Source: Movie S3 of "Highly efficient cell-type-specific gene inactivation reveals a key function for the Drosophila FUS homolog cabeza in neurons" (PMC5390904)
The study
The authors make null and conditional alleles of cabeza (caz), the Drosophila homolog of human FUS, a gene implicated in ALS and frontotemporal dementia. They remove caz from the whole animal or from chosen cell types and examine development, movement and life span.

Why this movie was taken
It belongs to the description of whole-body caz mutants. The flies are caz2, an allele made by imprecise P-element excision that deletes exons 1 to 3. They are pharate adults (adult form, at the end of the pupal stage) that were dissected out of the pupal case when partially eclosed. caz is X-linked and the paper used hemizygous males for null phenotypes; sex is not stated for this movie. Single view of whole flies on a dark textured surface, two visible at the start; no control flies are described in this movie. No fluorescent marker is mentioned; the yellow and green tones are not explained. The printed clock runs from 00:02:19 to 00:02:49, read as h:min:s. No speed-up is stated and there is no scale bar.

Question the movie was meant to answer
What posture and movements do these flies show once freed from the pupal case?

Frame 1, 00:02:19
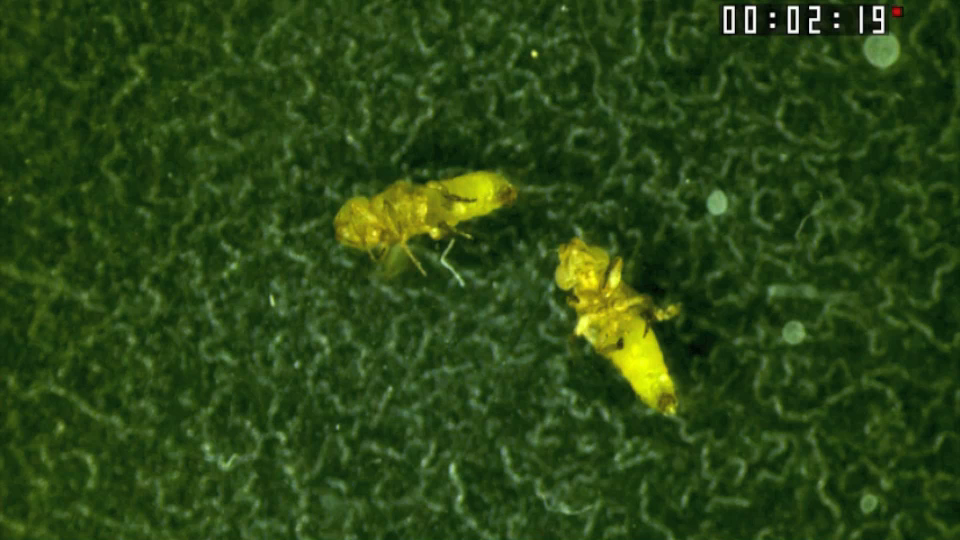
These two flies are pharate adults, with the adult body complete but the cuticle still soft. At eclosion, a fly normally inflates the ptilinum on its head to open the case, then pushes out with peristaltic abdominal contractions and leg movements. Within minutes it stands and walks, and it usually expands its wings within about half an hour [PMC10448111]. All this needs central circuits, motor neurons, neuromuscular junctions and muscle to work together. Caz is a mainly nuclear RNA-binding protein that acts in RNA processing, and these flies lack exons 1 to 3 of its gene. Because they were dissected out when partly eclosed, the movie can ask what their motor system does once the case no longer confines them.

At this moment neither fly stands. One lies roughly on its side, with a few legs extended beneath it; the other exposes its ventral side, with several legs bent against the thorax and a short, pleated appendage, probably an unexpanded wing, standing out beside them. Their long, pale abdomens also fit a newly emerged, untanned state. The legs are formed and jointed, so a gross absence of limbs does not explain the posture. Weakness, poor coordination, immaturity or handling could each explain it, and without a control a single frame cannot separate them or show whether the legs move.

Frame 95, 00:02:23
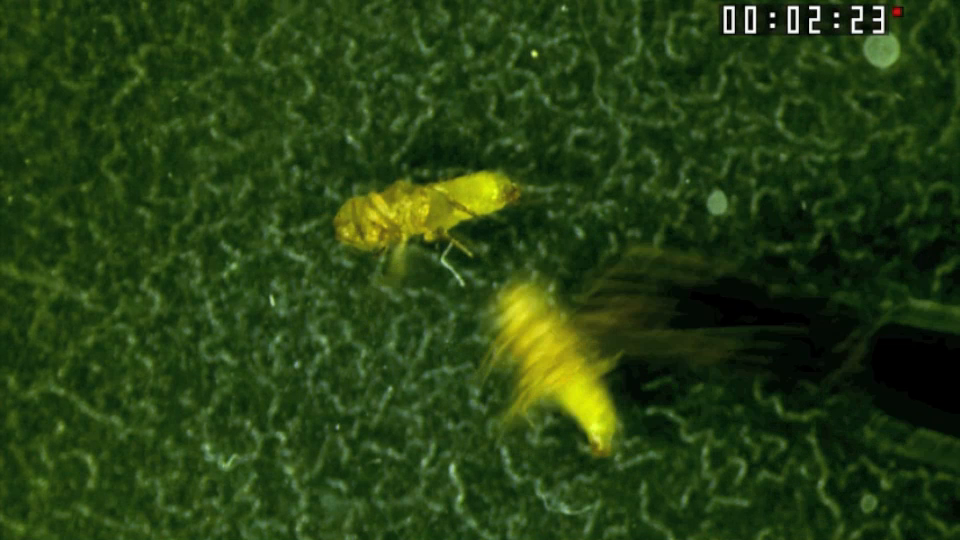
Both flies can move their legs, but over about three seconds neither turns this into righting or walking. The fly lying ventral side up swings a leg out from its thorax into a long reach and shifts its other legs, while its body stays in place. The fly on its side repeatedly repositions a leg beneath it, also without travelling. These movements begin before any visible touch, so at least some motor neurons, neuromuscular junctions and leg muscles are working, which argues against complete paralysis.

Healthy adult flies usually right themselves within seconds through coordinated pushing by several legs. Here the missing part could be force, timing between legs or grip, and soft cuticle or the dissection might contribute; the movie does not yet separate these.

By 02:23 a brush is pushing the ventral-up fly, so its sudden shift is passive and does not count as locomotion. The push probably tests whether touch can evoke a stronger response.

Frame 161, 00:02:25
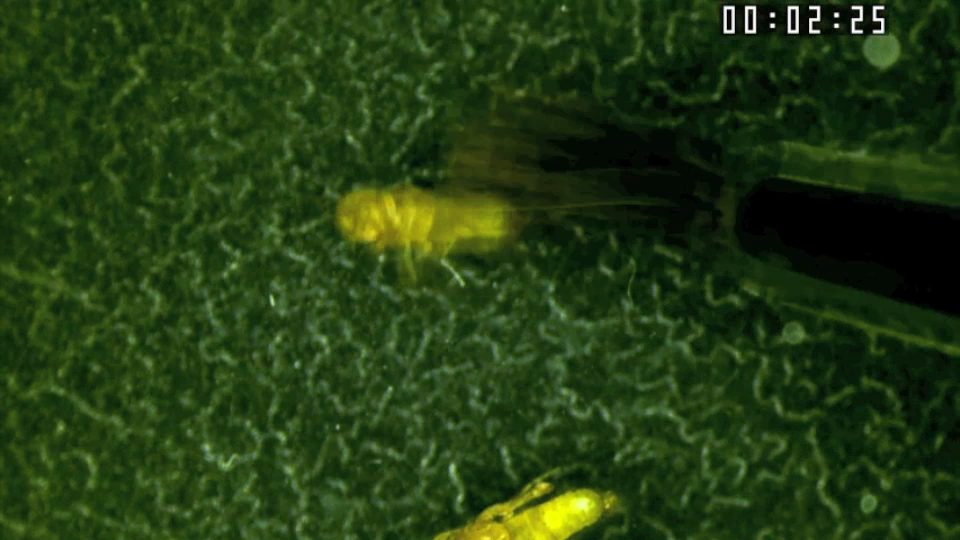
The fly on its side keeps driving a leg without help. Before the brush reaches it, one leg sweeps back and forth beneath the thorax over about two seconds, fast enough to blur, while head, thorax and abdomen stay in place. The motor neurons and muscles of that leg can therefore sustain repeated movement, which makes simple exhaustion after one stroke unlikely. Walking in healthy flies needs stance legs to grip and bear load while others swing, coordinated between thoracic segments; here the sweeps produce no visible thrust. Poor coordination, weak force or poor footing remain possible.

The other fly is carried to the edge of view by the brush and probably rolled off its back on the way. When the bristles leave it, at about 02:24, a short folded wing and a leg lie along one side of its abdomen and its ventral side no longer faces up. The turn happens under the bristles, so it is no evidence of righting. Its abdomen is briefly curved and then straighter, which may be passive bending of a soft body.

At 02:25 the brush reaches the side-lying fly, so its body shift is imposed, and any response to touch must be judged after release.

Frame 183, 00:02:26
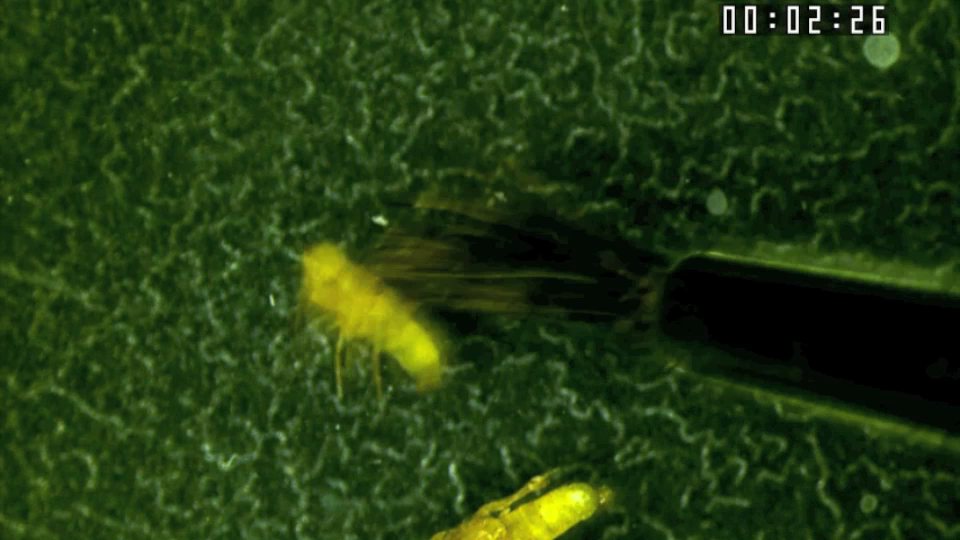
The side-lying fly is now being turned and displaced by the brush, and it shows no righting or walking in the brief gap between two strokes. The first stroke swings its abdomen around; when the bristles lift, head and thorax stay where they were left and two legs remain extended from the thorax. Just before the second stroke, a thin dark appendage, probably a hind leg, appears across the abdomen, so some leg movement may continue without contact. The second stroke then shifts the whole body again.

Touch on bristles and legs normally drives thoracic circuits that trigger kicking, righting or escape. Here the release lasts only a fraction of a second, too short to call the touch response absent. The extended legs might reflect muscle tone or simply passive joints.

The fly at the edge of view, now free of the brush, slightly repositions a leg alongside its abdomen but does not travel, which again fits preserved leg movement without effective locomotion.

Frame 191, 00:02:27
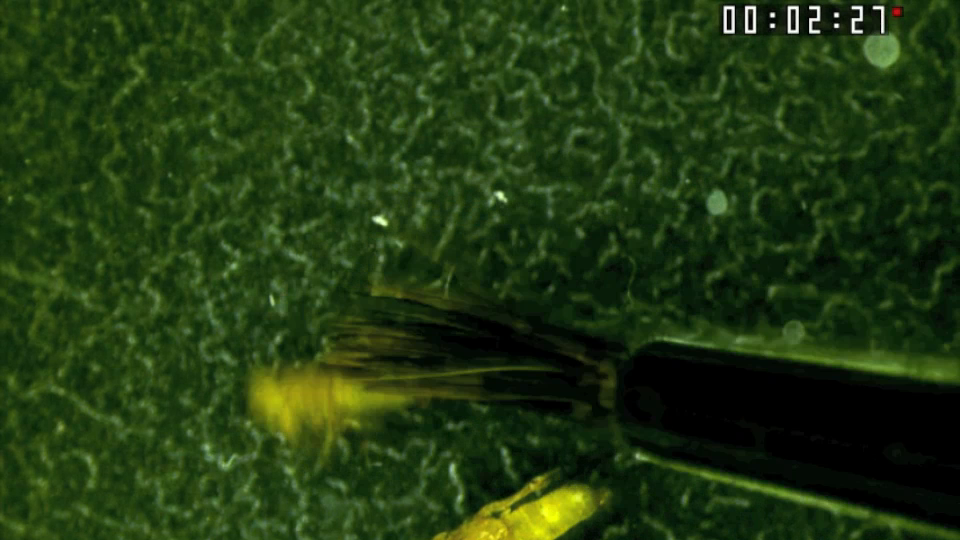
The side-lying fly is still being moved by the brush rather than by its own legs. With the bristles against its back, its head and thorax swing round until the body lies nearly level, and then the whole animal is swept along. Its legs may still be active: two that hung apart and straight draw together until their ends almost meet, before the fastest part of the push. Flexion by leg muscles could do this, but so could rolling of the thorax or drag on loose joints.

No leg visibly anchors the body. In standing flies, tarsal claws and adhesive pads grip while leg muscles resist a push. Here the fly lies on its side, with few feet placed to bear load, and a brush might dislodge even a healthy fly, so this cannot measure grip or strength.

The fly at the edge of view barely changes, showing no righting or travel after its own release.

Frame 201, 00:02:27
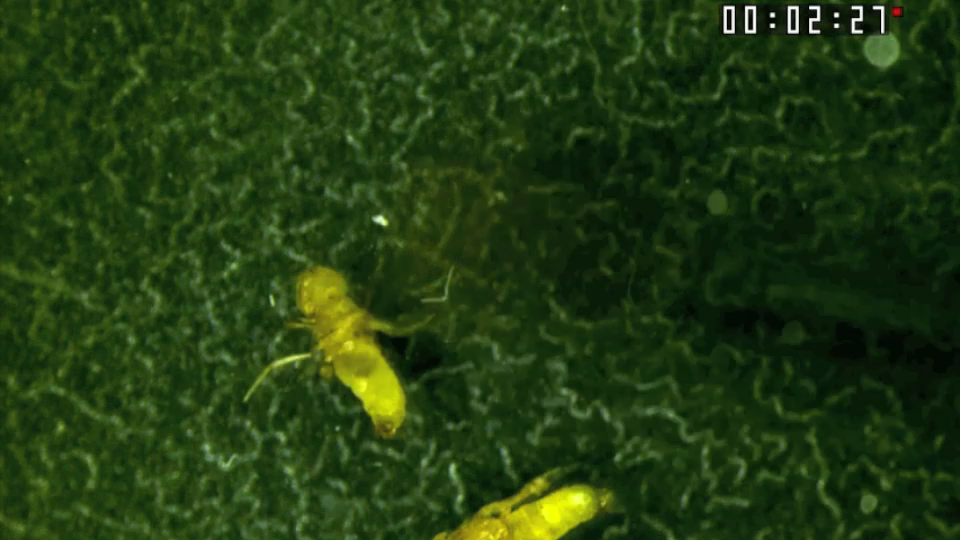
The brush has released the fly it was pushing, leaving it with legs splayed to both sides of the thorax but not yet supporting the body in a recognisable stance. The last push turns its long axis steeply, and the turning stops as the bristles lift, so this reorientation was imposed rather than righting. One leg stays stretched far out on one side while another reaches out on the opposite side. A faint leg-like process beside the head during release is gone a moment later, perhaps an active swing or just recoil as the bristles let go.

A standing fly flexes its leg joints and loads its feet beneath the body, using proprioceptive feedback to adjust muscle force. The wide spread might mean poor load-bearing or coordination, but it could simply be where the brush left the limbs. This is the start of a fairer test: unaided movement from here would be the fly's own. The other fly remains essentially unchanged.

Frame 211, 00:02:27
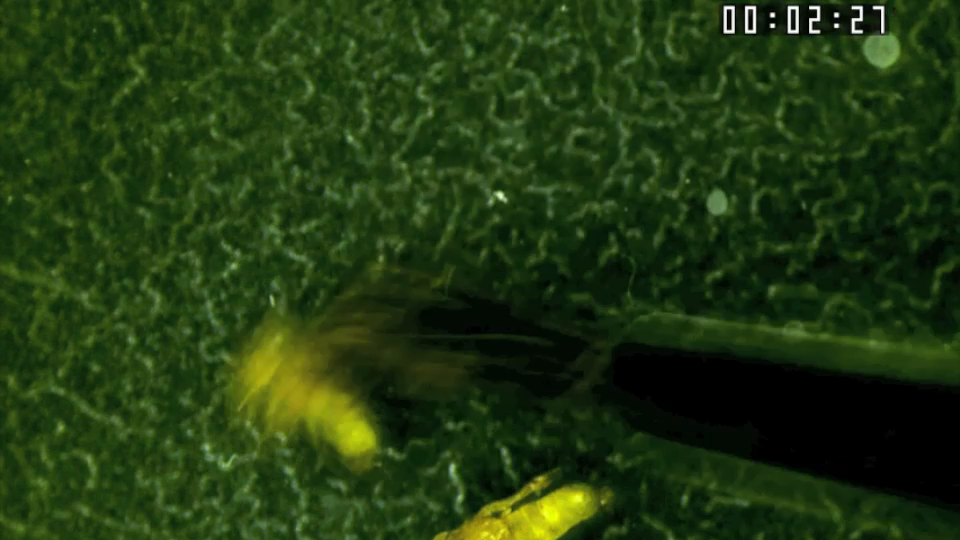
The released fly holds its splayed posture for only a fraction of a second before the brush strikes again, so the fairer test I anticipated in the last note is cut short. In that gap its head, thorax and abdomen stay where they were left, and the legs keep their spread with no clear stroke. Neither righting nor stepping begins, but touch-evoked righting can take longer than this to assemble, so its absence says little.

When the bristles press on the front of the body, the head and thorax are swept sideways farther than the abdomen tip, and the long axis turns. This fits a pushed body pivoting and sliding, with the abdomen trailing; no leg visibly braces against it. Motion blur hides the legs, so resistance or kicking during the stroke could be missed.

The other fly stays in place without visible righting, although it has been untouched for longer.

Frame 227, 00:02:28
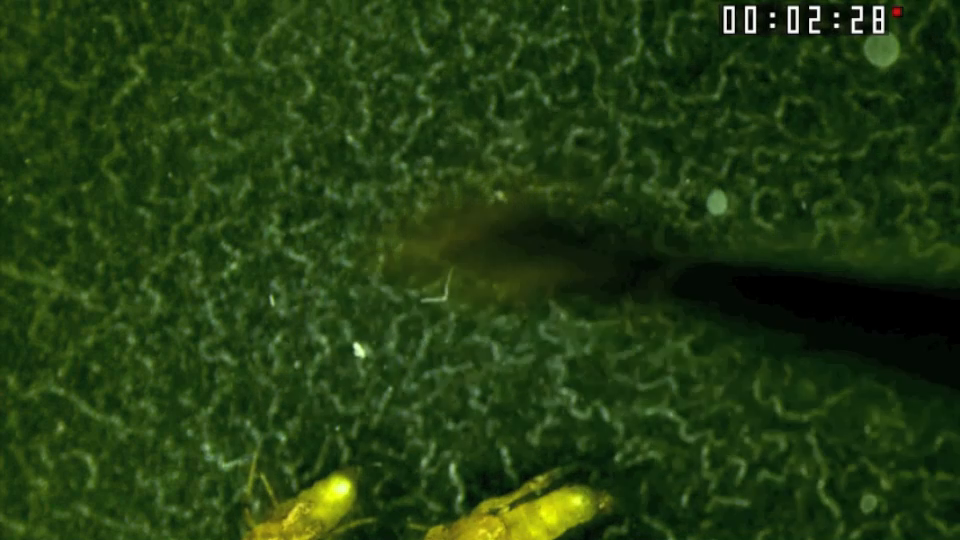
Both flies are now free of the brush, and neither begins walking. The stroke that began in the last note carries the released fly until it lies beside its companion, with its abdomen swung round. It was probably also rolled: as the bristles lift, short pleated wings appear over the base of its abdomen, so it now seems to lie dorsal side up. That change happened under the brush, so it does not count as righting. The fly then stops where it was left. Over the next few tenths of a second its abdomen stays in place and its legs remain outstretched, one held nearly straight out from the thorax. Extensor muscle tone could hold that leg, but so could stiff or passively resting joints.

The companion slightly extends the leg along its abdomen, and a thin process, probably another leg, reaches out near its front end. With no brush touching it, this probably reflects active leg muscle, again without travel.

The heads and front bodies are largely out of view, so stance and coordination cannot be judged fully. Still, the withdrawn brush makes the coming moments a better test of self-generated movement.

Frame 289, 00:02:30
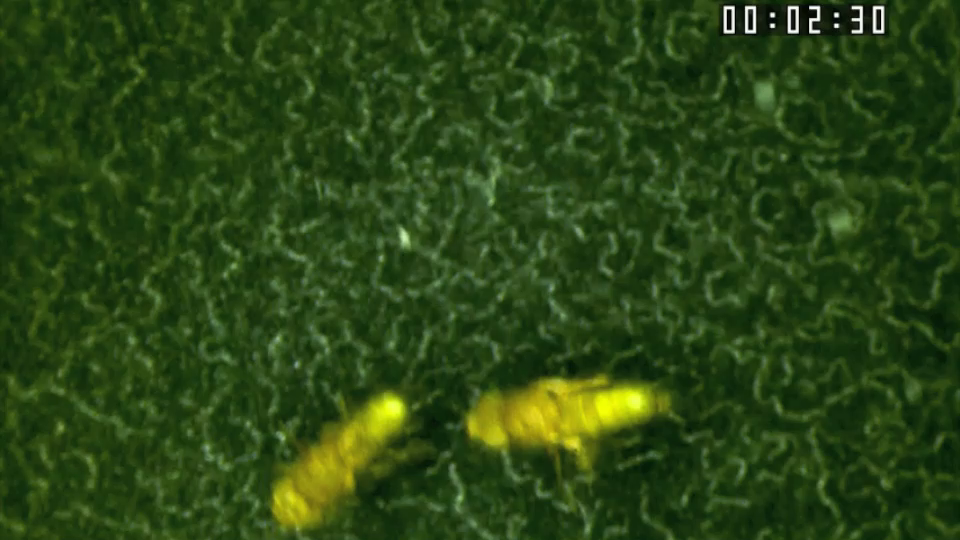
With the brush gone, both flies now move their own bodies. At about 02:28 the fly just released swings its abdomen tip roughly 0.15 of a body length one way, then about twice as far back, all within about seven tenths of a second, and its outstretched legs change position at the same time. Over the next second the tip edges another tenth of a body length toward the head. The specks on the dish stay exactly still meanwhile. Leg pushing is the likely cause, though abdominal muscle or rolling after a leg yields could contribute. The hind body of this mutant can therefore be moved fast and with some force, so the deficit is incomplete. With its head out of view, a step cannot be told from a turn.

Its companion also pivots, by about 10 degrees from about 02:29, as a front leg changes its reach and the leg beside the abdomen spreads away from the body. The pivot brings its head into view, and both eyes and the folded wings show that it lies dorsal side up.

The later, larger shift is passive, because both flies move together with the specks as the dish is moved. Both whole bodies are now visible, and blur hides any fine leg movement.

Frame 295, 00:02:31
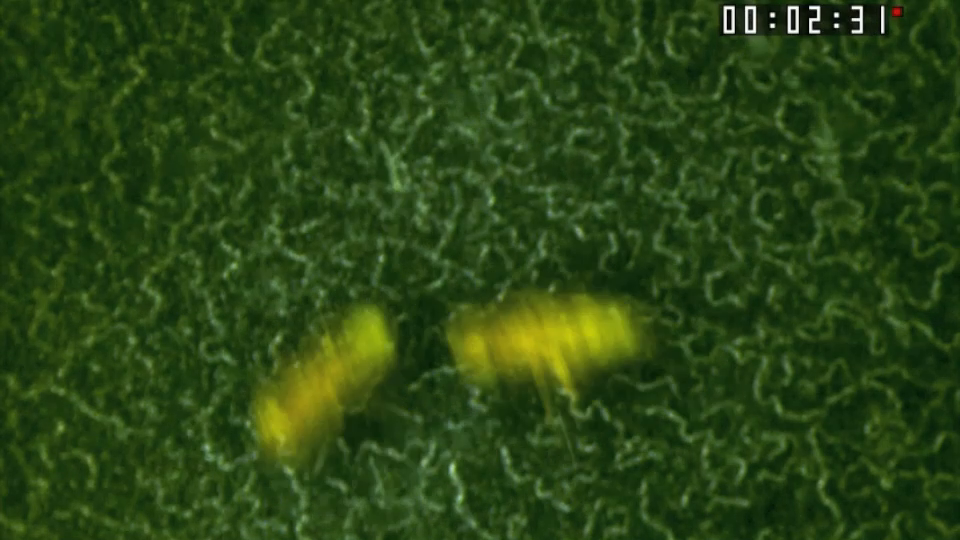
Both flies are still being carried passively with the dish, and neither visibly walks or rights itself. The two bodies and the scattered specks shift the same way by a similar amount, slowly at first and then faster, keeping nearly the same spacing and body angles. Stepping flies would move independently and relative to those specks.

The fine wavy texture does not move at all meanwhile, so it must lie outside the dish, and only the specks can serve as the reference for self-movement.

The fly with its legs in clearest view keeps at least two extended to one side of the thorax, without folding them under its body. Moving the dish can excite joint stretch receptors and bristles, which in healthy flies prompt bracing; none is recognisable here, but motion blur could hide small leg contractions.

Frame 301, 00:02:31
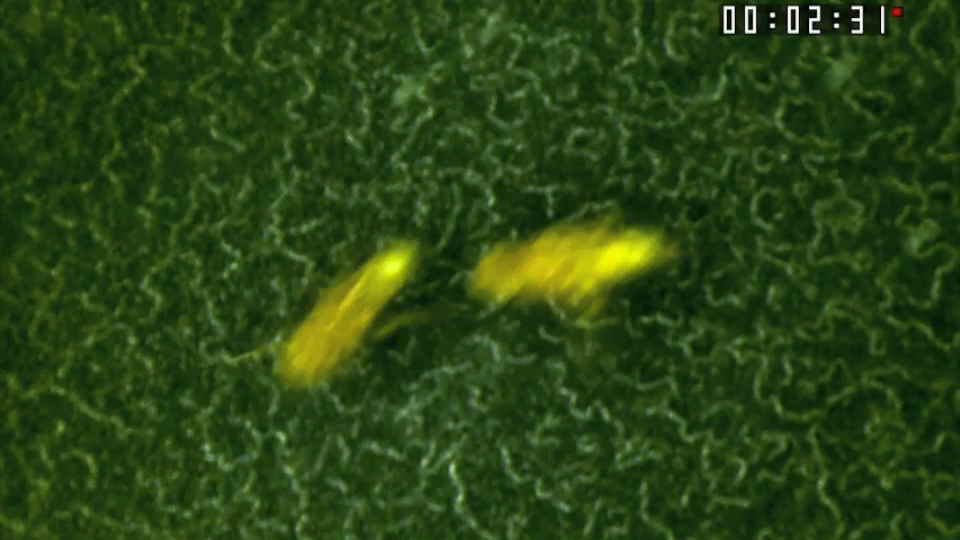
Both flies are still carried passively with the dish, and little can be said about their legs. The bodies and specks again shift together by about the same amount, so none of this travel is walking.

Against that shared motion, one fly's curved leg seems to reach farther from its body, and a thin leg then shows on the opposite side and stays visible. Extensor muscles could produce this, in keeping with the earlier signs of working motor neurons and muscle. Inertia of loose limbs, a slight body roll or motion blur could do the same, so I would call active movement possible rather than shown.

Its companion's slender legs fade as the motion smears them, while a thicker projection beside them, probably a folded wing, stays out from the thorax. The fading is therefore no sign of flexion.

Neither fly gathers its legs into a recognisable load-bearing stance, though a moving dish makes this a poor test.

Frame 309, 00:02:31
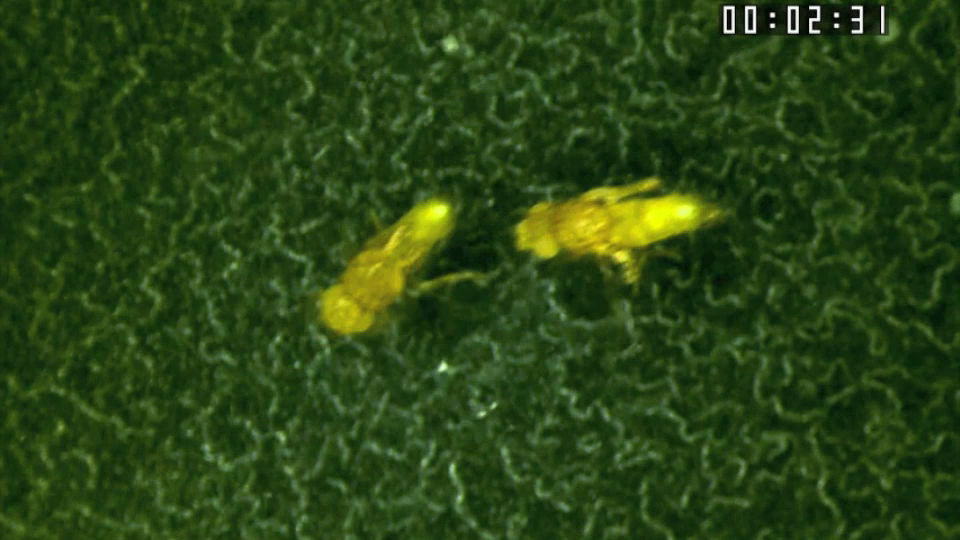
Both flies are still being carried by the dish, now more slowly, and neither adds walking of its own. In the later part of the interval, bodies and specks shift together by nearly the same small amount, and both animals keep their body angles. One fly's long, curved leg stays stretched out without folding or pushing. Sustained extensor activity or a passive limb could hold it there; the thin leg seen on the opposite side near its front is no longer clear, so I cannot call that a stroke.

Its companion still lies dorsal side up, with both eyes and short, pleated, unexpanded wings on either side of the thorax now sharply visible, so righting is no longer its challenge. Folded wings are normal just after eclosion, before hemolymph pressure spreads them, so they do not show a defect. What it still has to do is bring its legs under the body and lift it.

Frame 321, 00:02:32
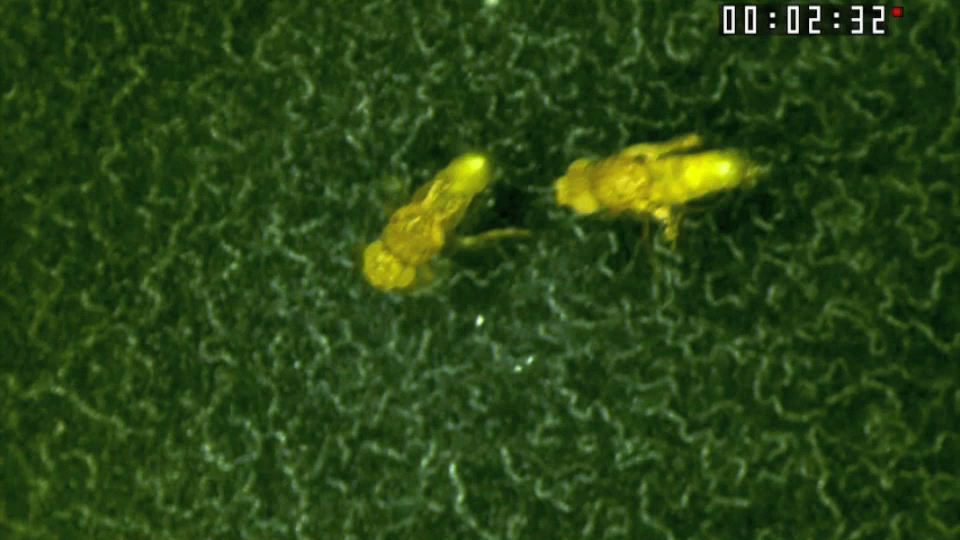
Both flies are still carried by the dish and add no walking of their own. It drifts slowly and then jerks, yet the bodies and specks end up displaced by almost the same amount, with each fly's body angle and the spacing between the two nearly kept. Neither fly slides visibly, but this need not mean the feet are gripping, since body weight or a moist, soft cuticle against the dish could hold them.

The fly with the folded wings shows slender legs reaching out from beneath one wing, most clearly just before the jerk. They were faintly visible earlier, so sharper viewing explains this at least as well as active extension. They spread away from the body, and whether they bear load cannot be seen.

Its companion still holds its long leg out through the jerk, with no recognisable bracing stroke. Its head now looks two-lobed, perhaps with both eyes in view, which could mean a slight body roll or just a clearer view.

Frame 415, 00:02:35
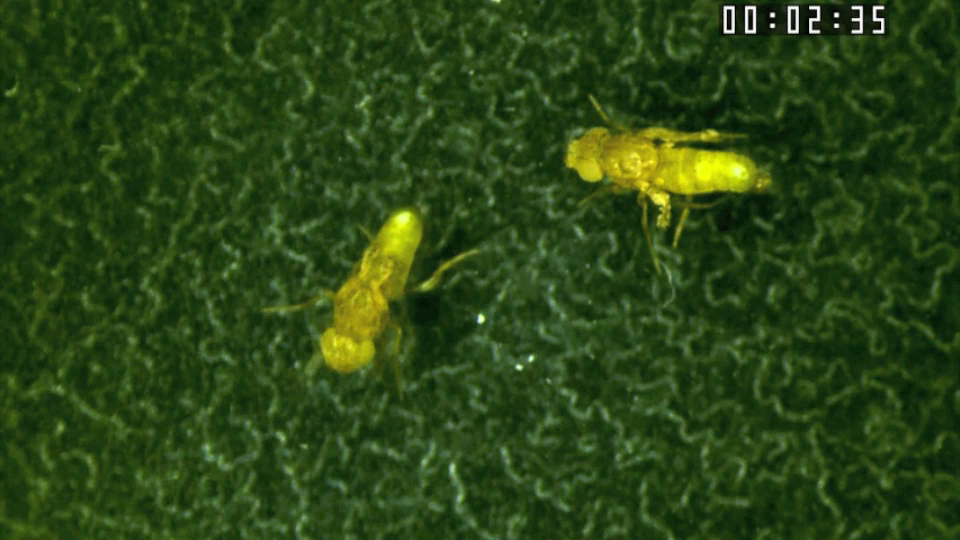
One fly now moves under its own power: its legs work against the dish, and over about three seconds it crawls head first, in uneven starts, by a little over half a body length. No brush touches it, and the specks that marked dish movement stay put. It also looks dorsal side up, with both eyes visible. Its front legs reach ahead, and a leg that first pointed rearward swings out to the side, resembling the swing phase of a step. I previously found no effective locomotion; this fly retains some, so its leg motor circuits, synapses and muscles can produce thrust.

The crawl is slow and poorly supported. The long leg opposite stays outstretched and mostly trails, with no clear swing. Healthy adults usually cover several body lengths per second in coordinated tripods, but without controls, immaturity or dissection could contribute as well as caz loss.

Its companion pivots slightly on widely splayed legs without advancing, probably through weak or unbalanced pushes.

